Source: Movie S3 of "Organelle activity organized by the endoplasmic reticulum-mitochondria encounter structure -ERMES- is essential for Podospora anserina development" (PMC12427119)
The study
The authors examine what ERMES, a protein complex tethering the endoplasmic reticulum to mitochondria, does for organelles, growth and sexual development in this filamentous fungus. They use mdm10-1, a thermosensitive missense mutant (L420P) of the mitochondrial ERMES protein MDM10.

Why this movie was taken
It belongs to the peroxisome analysis and is paired with a wild-type movie. It should show a living mdm10-1 leading hypha at the restrictive temperature, 37°C (colonies grown at 27°C, then 12 h at 37°C). Green is FOX2-GFP, a peroxisomal fatty acid β-oxidation enzyme tagged at its own locus, marking peroxisomes. Top: GFP alone; bottom: GFP over bright field. Confocal time-lapse; the printed clock runs from 0 to 02:00 (min:s), about 0.35 s per frame over 343 frames. Scale bar 5 µm.

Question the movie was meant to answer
What do peroxisomes look like in this hypha, and how, if at all, do they move over time?

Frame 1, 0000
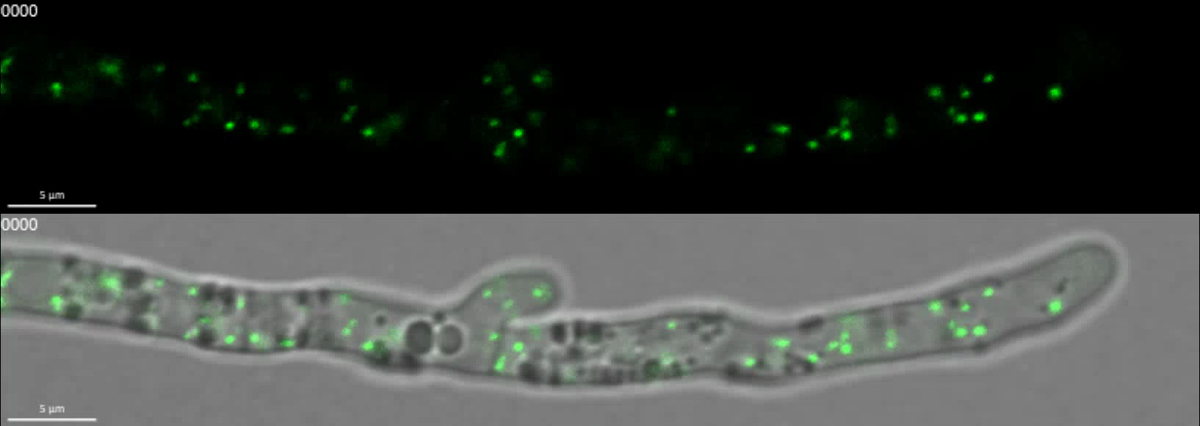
This is a leading hypha of *Podospora*, a tube-shaped cell that extends at its tip while its cytoplasm supplies membrane and organelles from behind. Peroxisomes import FOX2 and other enzymes that break down fatty acids, so FOX2-GFP reports where import-competent peroxisomes lie. In other filamentous fungi only about 5% of peroxisomes make fast directed runs, carried by moving early endosomes, while the rest jitter (PMC5176036). ERMES tethers ER to mitochondria, so any effect of the MDM10 defect on peroxisomes could be indirect, through lipid supply, cell architecture or transport. The movie tests whether they keep their form and mobility after 12 h at 37°C.

At the start, the mutant still makes many separate peroxisomes and loads them with FOX2, since the signal is concentrated in small puncta with little cytosolic haze. Most are round and roughly half a micrometre across; a few look elongated or touch, which could be clustering, division or unresolved neighbours, and fainter ones probably lie out of focus. The last 3 µm or so behind the apex has none in focus. A thin line crosses the trunk at the notch of the short lateral branch, most likely a septum; if so, the branch and the two large spheres (vacuoles or lipid droplets) belong to the compartment behind it, and the stretch packed with dark granules lies at the rear of the apical compartment. One frame cannot show motion.

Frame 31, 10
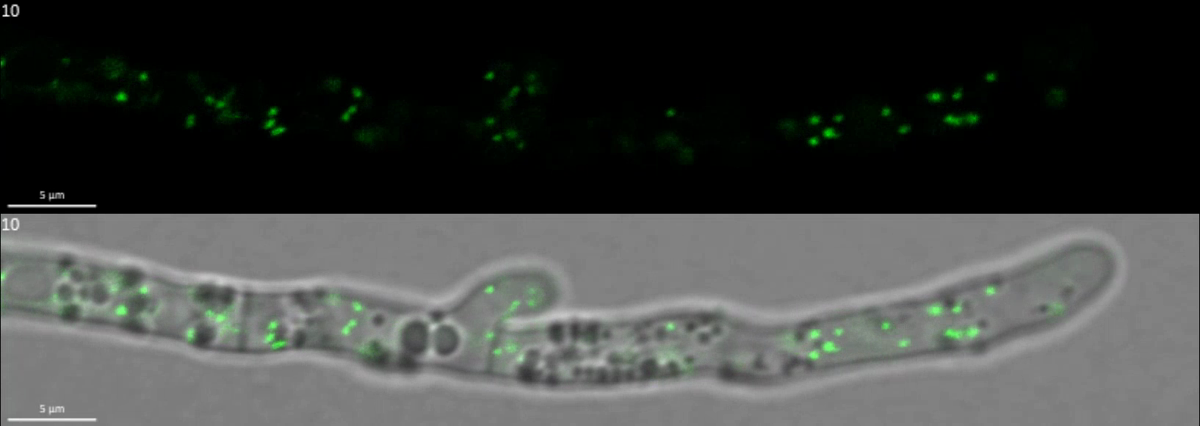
Over these ten seconds the peroxisomes stay mobile in the mutant, mostly over short distances. Behind the apex, several gather into a loose group of four or five, then spread out again, while others hold their places, including one in the granule-packed stretch and several in the branch. Behind the large spheres, a row of peroxisomes has become a tight trio. Shifts of about 1-2 µm in mixed directions suggest jitter and local cytoplasmic mixing. One peroxisome far back in the hypha goes further at the start, slipping about 2.5 µm rearward within about 1.5 s among stationary neighbours before it blurs, which fits a brief motor-driven step better than mixing. No longer run is clear in this crowd.

Dark granules also rearrange, so part of the movement is probably shared cytoplasmic motion. The peroxisome nearest the apex remains almost in place, then turns faint and blurred, most likely by leaving the focal plane rather than losing FOX2. A faint signal also comes and goes within the apical dome, so the tip is not strictly peroxisome-free. The apex has not measurably advanced.

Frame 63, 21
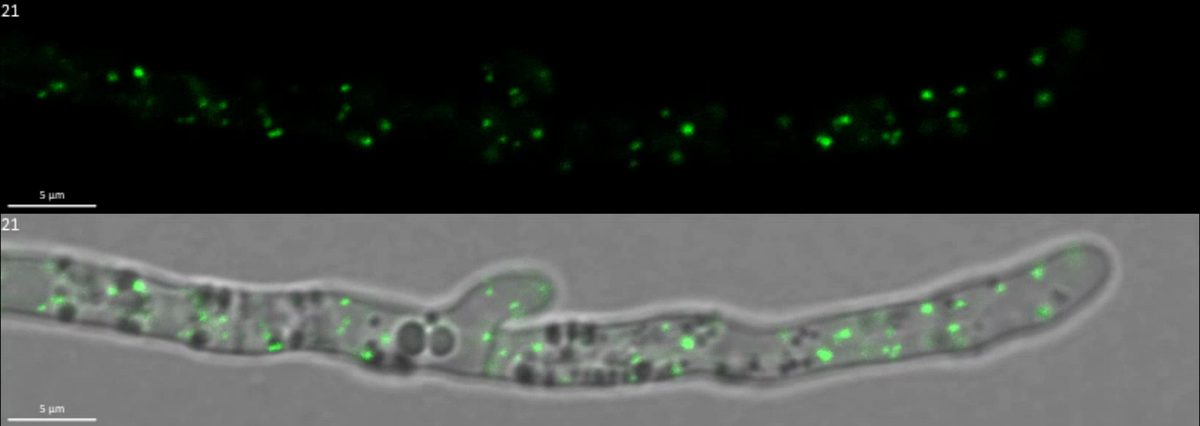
Most peroxisomes remain mobile but confined, yet the mutant also makes a clear directed run. Behind the large spheres, a bright peroxisome hovers until about 12 s, then moves about 3 µm rearward in some 2.5 s, dimming as it probably leaves focus. A trio lying just beyond its path hardly shifts, so a motor, perhaps through a moving endosome, is likelier than flow. Behind the apex, by contrast, the loose group draws together over several seconds into a tight cluster, then begins to separate, with some members ending about 1-2 µm closer to the tip; nearby dark granules shift less. Because the cluster resolves again, contact is more likely than fusion.

Near the apex, the peroxisome that had blurred sharpens again almost in place, which supports the focal-plane explanation. A second brightens beside it with little displacement, and a faint signal persists in the dome. In the granule-packed stretch, a large bright peroxisome appears within about two seconds and then stays, probably having risen into focus; a rapid arrival cannot be excluded. The apex still has not measurably advanced.

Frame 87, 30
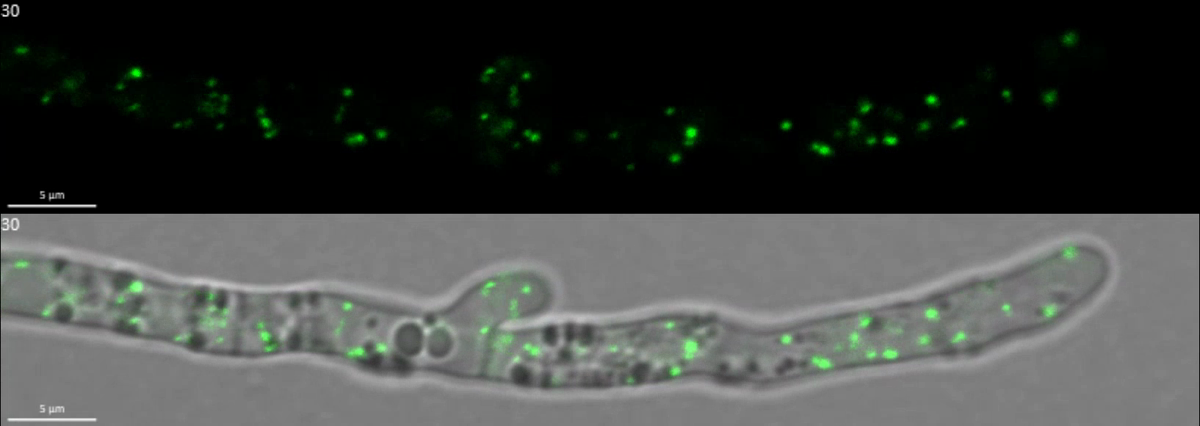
The mutant can move individual peroxisomes quickly and far, although most remain confined. Far back in the hypha, one of two adjacent peroxisomes leaves its partner at about 27 s and travels about 5 µm rearward in some 3 s, reaching 2 µm/s, while its partner and a large neighbour stay put. Behind the apex, one of a side-by-side pair steps about 1.5 µm rearward within roughly 1.5 s. Beside them, another that had been resting by a dark granule sets off tipward at about 28 s and covers nearly 3 µm in about 1.5 s before stopping, and it can be followed continuously. Opposite moves at this speed among stationary neighbours point to motors on tracks, probably microtubules, and argue against bulk flow.

In the dome, the faint signal sharpens almost in place as the peroxisome just behind it disappears, so focal drift is likelier than tipward delivery. The large peroxisome in the granule-packed stretch stays near its place, as if hemmed in or tethered. The apex still has not measurably advanced.

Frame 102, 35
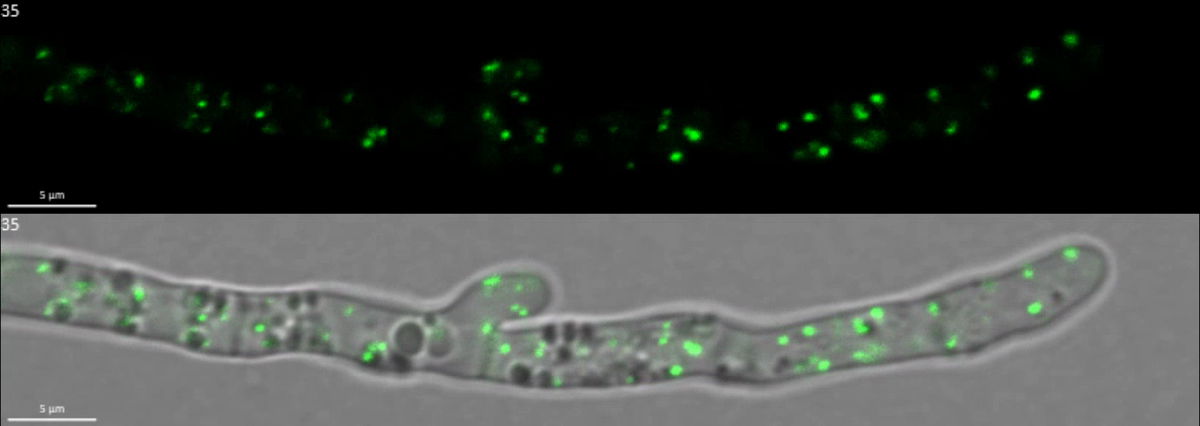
The mutant's peroxisomes keep regrouping without fusing, and some contacts follow the long axis of the hypha. Behind the apex, scattered peroxisomes gather by about 33 s into two side-by-side groups. One then draws into a row of about three, some 1.5 µm long and parallel to the cell axis, before blurring about a second later. Peroxisomes sharing a microtubule track could line up this way, as could chance contact or a dividing peroxisome; the tracks are not labelled. A touching pair nearby separates by about 32 s, and its members end up apart across the hypha, which fits contact between separate organelles.

Near the apex, one peroxisome shifts about 0.7 µm rearward within roughly a second, while the one in the dome brightens in place. Another flickers into view, fades and returns, probably crossing the focal plane. The large peroxisome in the granule-packed stretch still holds its place. No long run is clear, and the apex has not measurably advanced.

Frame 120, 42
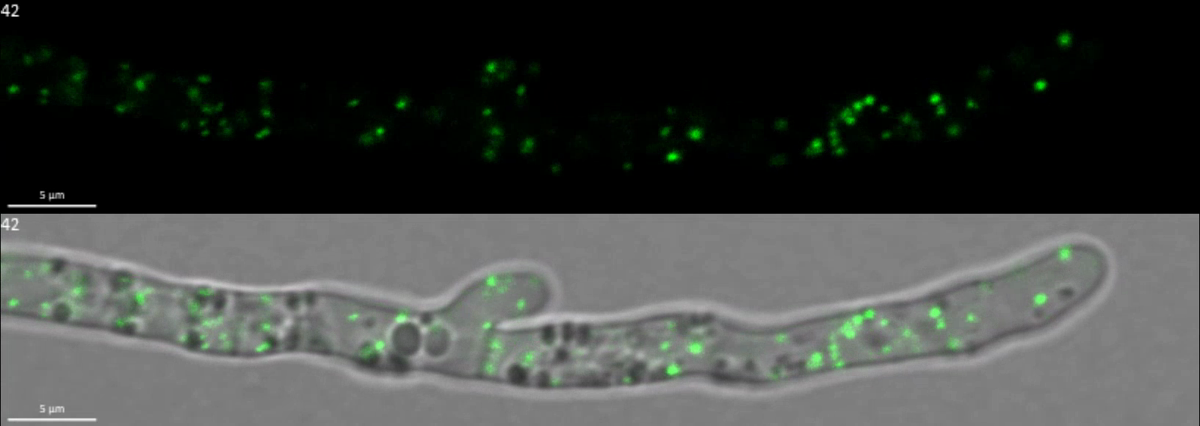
Peroxisomes behind the mutant's apex keep reorganising into lines, which strengthens the idea that they follow shared structures. By 36 s, several form a broken row about 5 µm long, parallel to the hyphal axis. Part of it was blurred just before, so some members probably came into focus rather than travelled there. The row then breaks into small groups, while peroxisomes on the opposite side draw into a chain. By 42 s, many separate puncta form an arc across the hypha. They could be following a curved microtubule bundle or packing around the edge of a rounded organelle such as a vacuole or nucleus, but neither is labelled. Successive gathering and separation make one beaded, dividing peroxisome an unlikely explanation for the whole arc.

Elsewhere movement is more limited: the large peroxisome in the granule-packed stretch stays near its place, and the two near the apex shift by only about half a micrometre. Just behind the large sphere near the branch, one steps about 1.3 µm tipward onto the sphere's rim around 40 s, then rests there. The apex has not measurably advanced.

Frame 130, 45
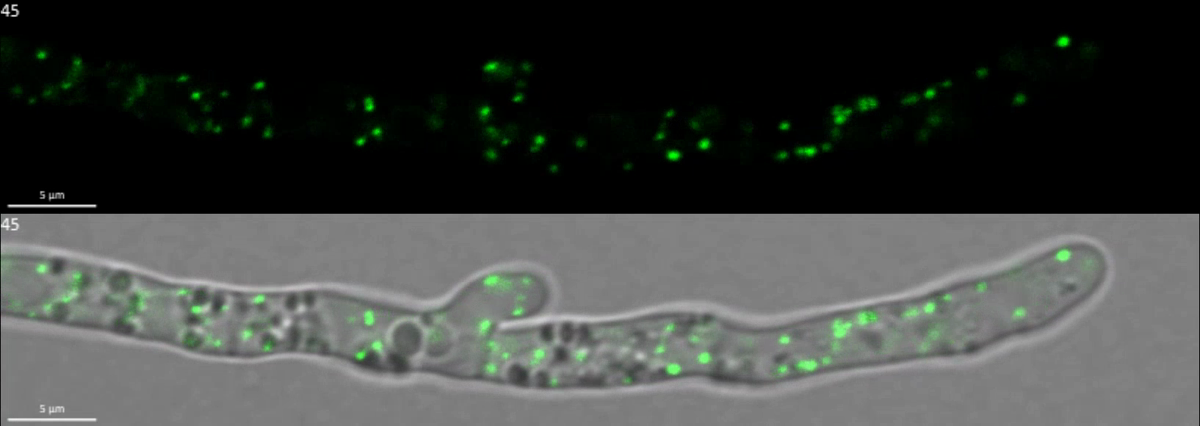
The mutant still moves individual peroxisomes in short, directed steps, and three shift rearward late in this interval. One behind the apex holds still until about 44 s, then slips back roughly 1.4 µm in about a second, dimming as it probably leaves focus. A second first drifts across the hypha toward its flank, then turns rearward for about 1 µm. The third, beside the large sphere near the branch, had been resting since about 40 s but now moves back about 2 µm at 1-2 µm/s. The dome peroxisome and others nearby stay put, so motor-driven steps or local cytoplasmic flow fit better than bulk flow of the whole cell.

The arc opens into a rear group and a broken row following the hyphal flank for several micrometres. Its persistence as a line after losing its curve favours a shared track, probably microtubules, over packing around one rounded organelle. Two other peroxisomes meet, then blur and seem to part again, so fusion is not evident. The apex has not measurably advanced.

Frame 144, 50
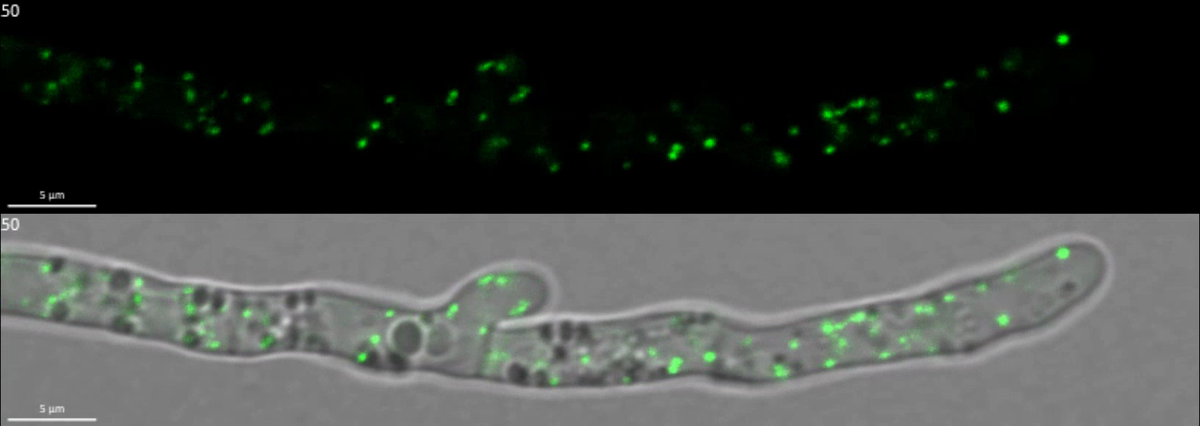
The mutant makes another long peroxisome run, this time toward the branch. Behind the large sphere near the branch, two touching peroxisomes slip rearward by about a micrometre, blur, then return as an elongated pair. At about 48 s they separate: one passes the sphere and reaches the branch base by 50 s, covering nearly 5 µm at about 2 µm/s, while the other follows only about 1.5 µm. Nearby peroxisomes barely move, and the run reverses the earlier drift, so a microtubule motor, perhaps via an endosome, is likelier than bulk flow. The whole run lies behind the septum, as expected if the branch draws on the compartment it grows from. Since they were already a doublet at 45 s, this looks like separation of contacting organelles, though the end of a division is possible.

Elsewhere, the flank row tightens into a near-continuous rod, then resolves into beads again, as expected of separate peroxisomes on a shared track. The dome peroxisome stays put; the next one back brightens and shifts about 1 µm rearward. The apex has not measurably advanced.

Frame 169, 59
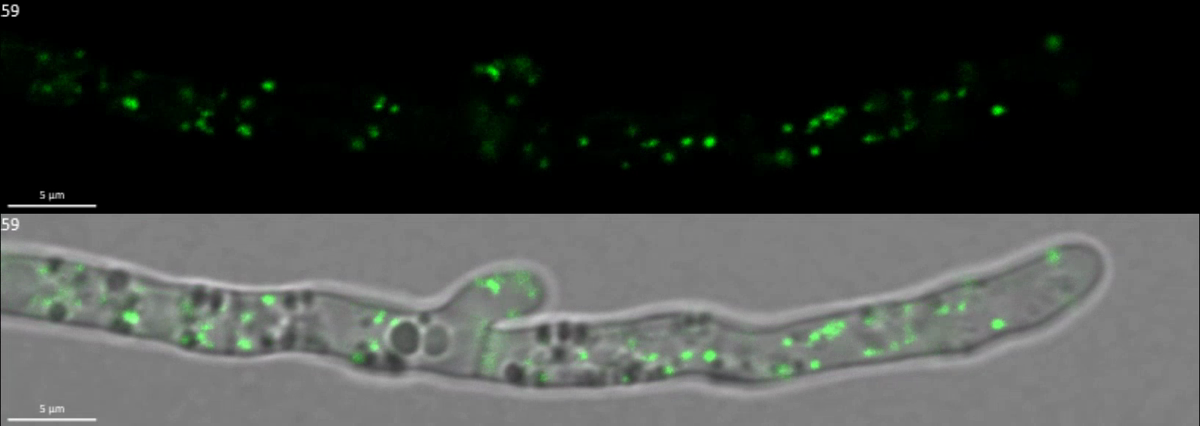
The mutant's peroxisomes repeat the cycle of gathering and scattering. Behind the apex, the beaded row breaks up by about 53-55 s, then by 57 s several peroxisomes regroup into a tight oblique row about 2 µm long, still present at 59 s roughly a micrometre rearward of the first. Re-forming so close to the same site suggests a lasting local structure, such as a microtubule bundle, or confinement between larger organelles. Some members may only be re-entering focus.

The peroxisome that ran to the branch base slows sharply at the mouth of the branch, moving only about 1 µm farther in two seconds while it blurs. The motor-like run therefore ends there, and whether it goes deeper into the branch is not visible. Peroxisomes on both sides of the septum sharpen around 55-56 s, then blur, most likely through a focal change; the haze on the apical side ends abruptly at the septum.

In the granule-packed stretch, a touching pair separates beside the large peroxisome, which barely moves. The long-resting dome peroxisome slips about 0.5 µm rearward and dims, probably by leaving focus. The apex has not measurably advanced.

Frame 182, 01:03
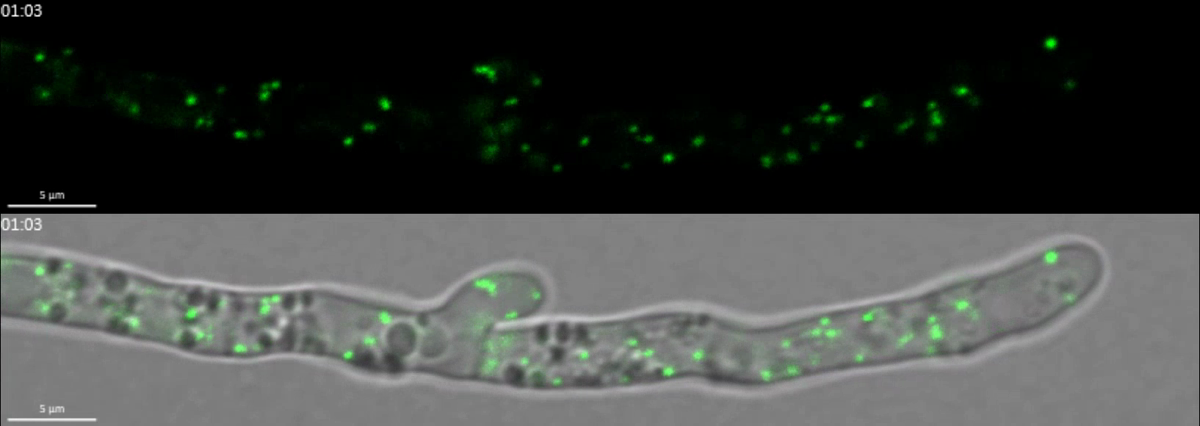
The mutant shows one of its fastest directed peroxisome movements so far, again rearward. The bright peroxisome just behind the apex creeps back by less than 1 µm until about 01:01. Then it speeds up and covers about 3 µm in some 1.4 s, passing through each intermediate position, before it stops among other peroxisomes. The switch from creep to a fast step and then arrest fits brief engagement of a motor, perhaps through a moving endosome. The dome peroxisome does not follow, which argues against a general rearward flow.

Farther back, the tight oblique row first compacts, then resolves into separate puncta by about 01:02, so this contact too was reversible. The dome peroxisome sharpens almost in place, supporting its earlier dimming as a focal change. In the granule-packed stretch, the long-resting large peroxisome shifts rearward by about half a micrometre and dims, so it is not rigidly fixed. The apex has not measurably advanced.

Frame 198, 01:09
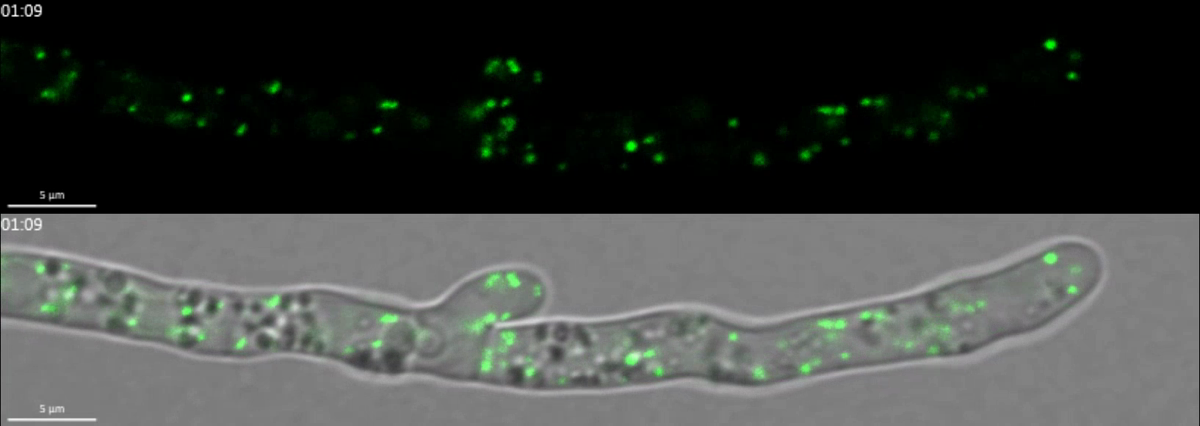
The largest peroxisome in the granule-packed stretch breaks free and runs. After resting there for over 40 s, it moves about 4 µm rearward between 01:03 and 01:05, at about 2.3 µm/s, staying in focus all the way, then stops abruptly beside a small neighbour. Other peroxisomes and the dark granules around it hardly move, so motor transport is far likelier than flow or focal change. Its size and the crowded cytoplasm evidently do not prevent transport; its long rest suggests that it was tethered, or simply had no motor engaged.

Most others jostle and regroup. In the branch, a compact group opens into an arc of four by 01:06, then separates into two sets, so these contacts are reversible. Behind the apex, scattered peroxisomes draw into two short rows along the cell axis by 01:09, again suggesting shared tracks, probably microtubules.

The dome holds at least three peroxisomes: a faint one near the other two shows at 01:06 and again at 01:09, probably crossing the focal plane. The apex has not measurably advanced.

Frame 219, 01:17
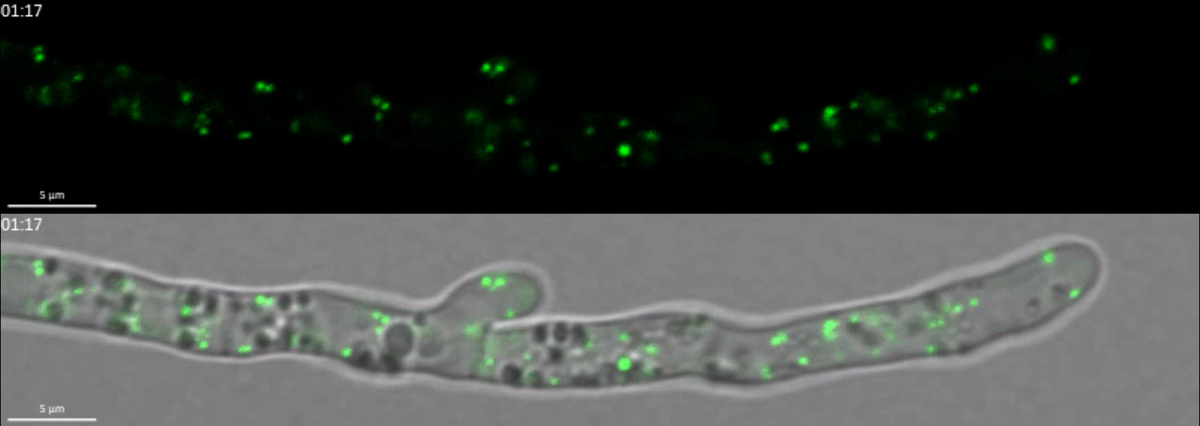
The mutant's peroxisomes only regroup locally over this interval, and what looks like a run is not one. Near the rear of the tip region, one peroxisome holds still until about 01:12 and is gone about a second later, while another nearly 3 µm tipward becomes bright and stays. The second was already faintly present in its place and brightened before the first faded, so two separate peroxisomes crossed the focal plane in opposite senses. Ahead of them, the two short rows break into beads, then part of them gathers into a compact cluster.

In the branch, peroxisomes draw into a near-continuous rod by 01:14, then resolve into two puncta by 01:17, again contact rather than fusion. The large peroxisome in the granule-packed stretch moves back about half a micrometre and rests near where its run ended, as expected if it is loosely confined.

By 01:17 peroxisomes at the branch base and in the dome fade almost in place, probably leaving focus rather than losing FOX2. The apex has not measurably advanced.

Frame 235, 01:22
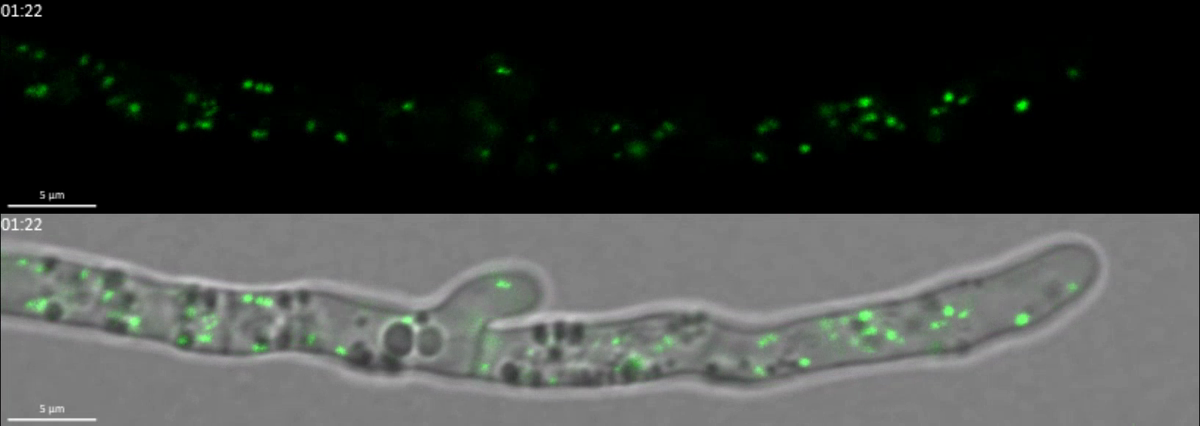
The mutant makes its clearest run near the apex so far, this time rearward out of the dome. One of the two peroxisomes there stays by the hyphal flank until about 01:19, then crosses almost 2 µm of cytoplasm to touch its partner by 01:20. Within another second it lies nearly 3 µm farther back, at roughly 4 µm/s, then slows sharply and stops near the opposite flank. Its partner barely moves, so a motor-driven run, perhaps on an endosome, fits better than flow of the whole dome. The brief touch and clean departure rule out stable fusion here. It had only dimmed at 01:17 and brightens again before leaving, supporting a focal change.

Beside the large sphere near the branch, a peroxisome creeps about 1.5 µm tipward over several seconds, much slower, perhaps squeezing past. Behind the apex, several join into an oblique streak at 01:18, then separate. The large peroxisome in the granule-packed stretch stays near its place but blurs. The apex has not measurably advanced.

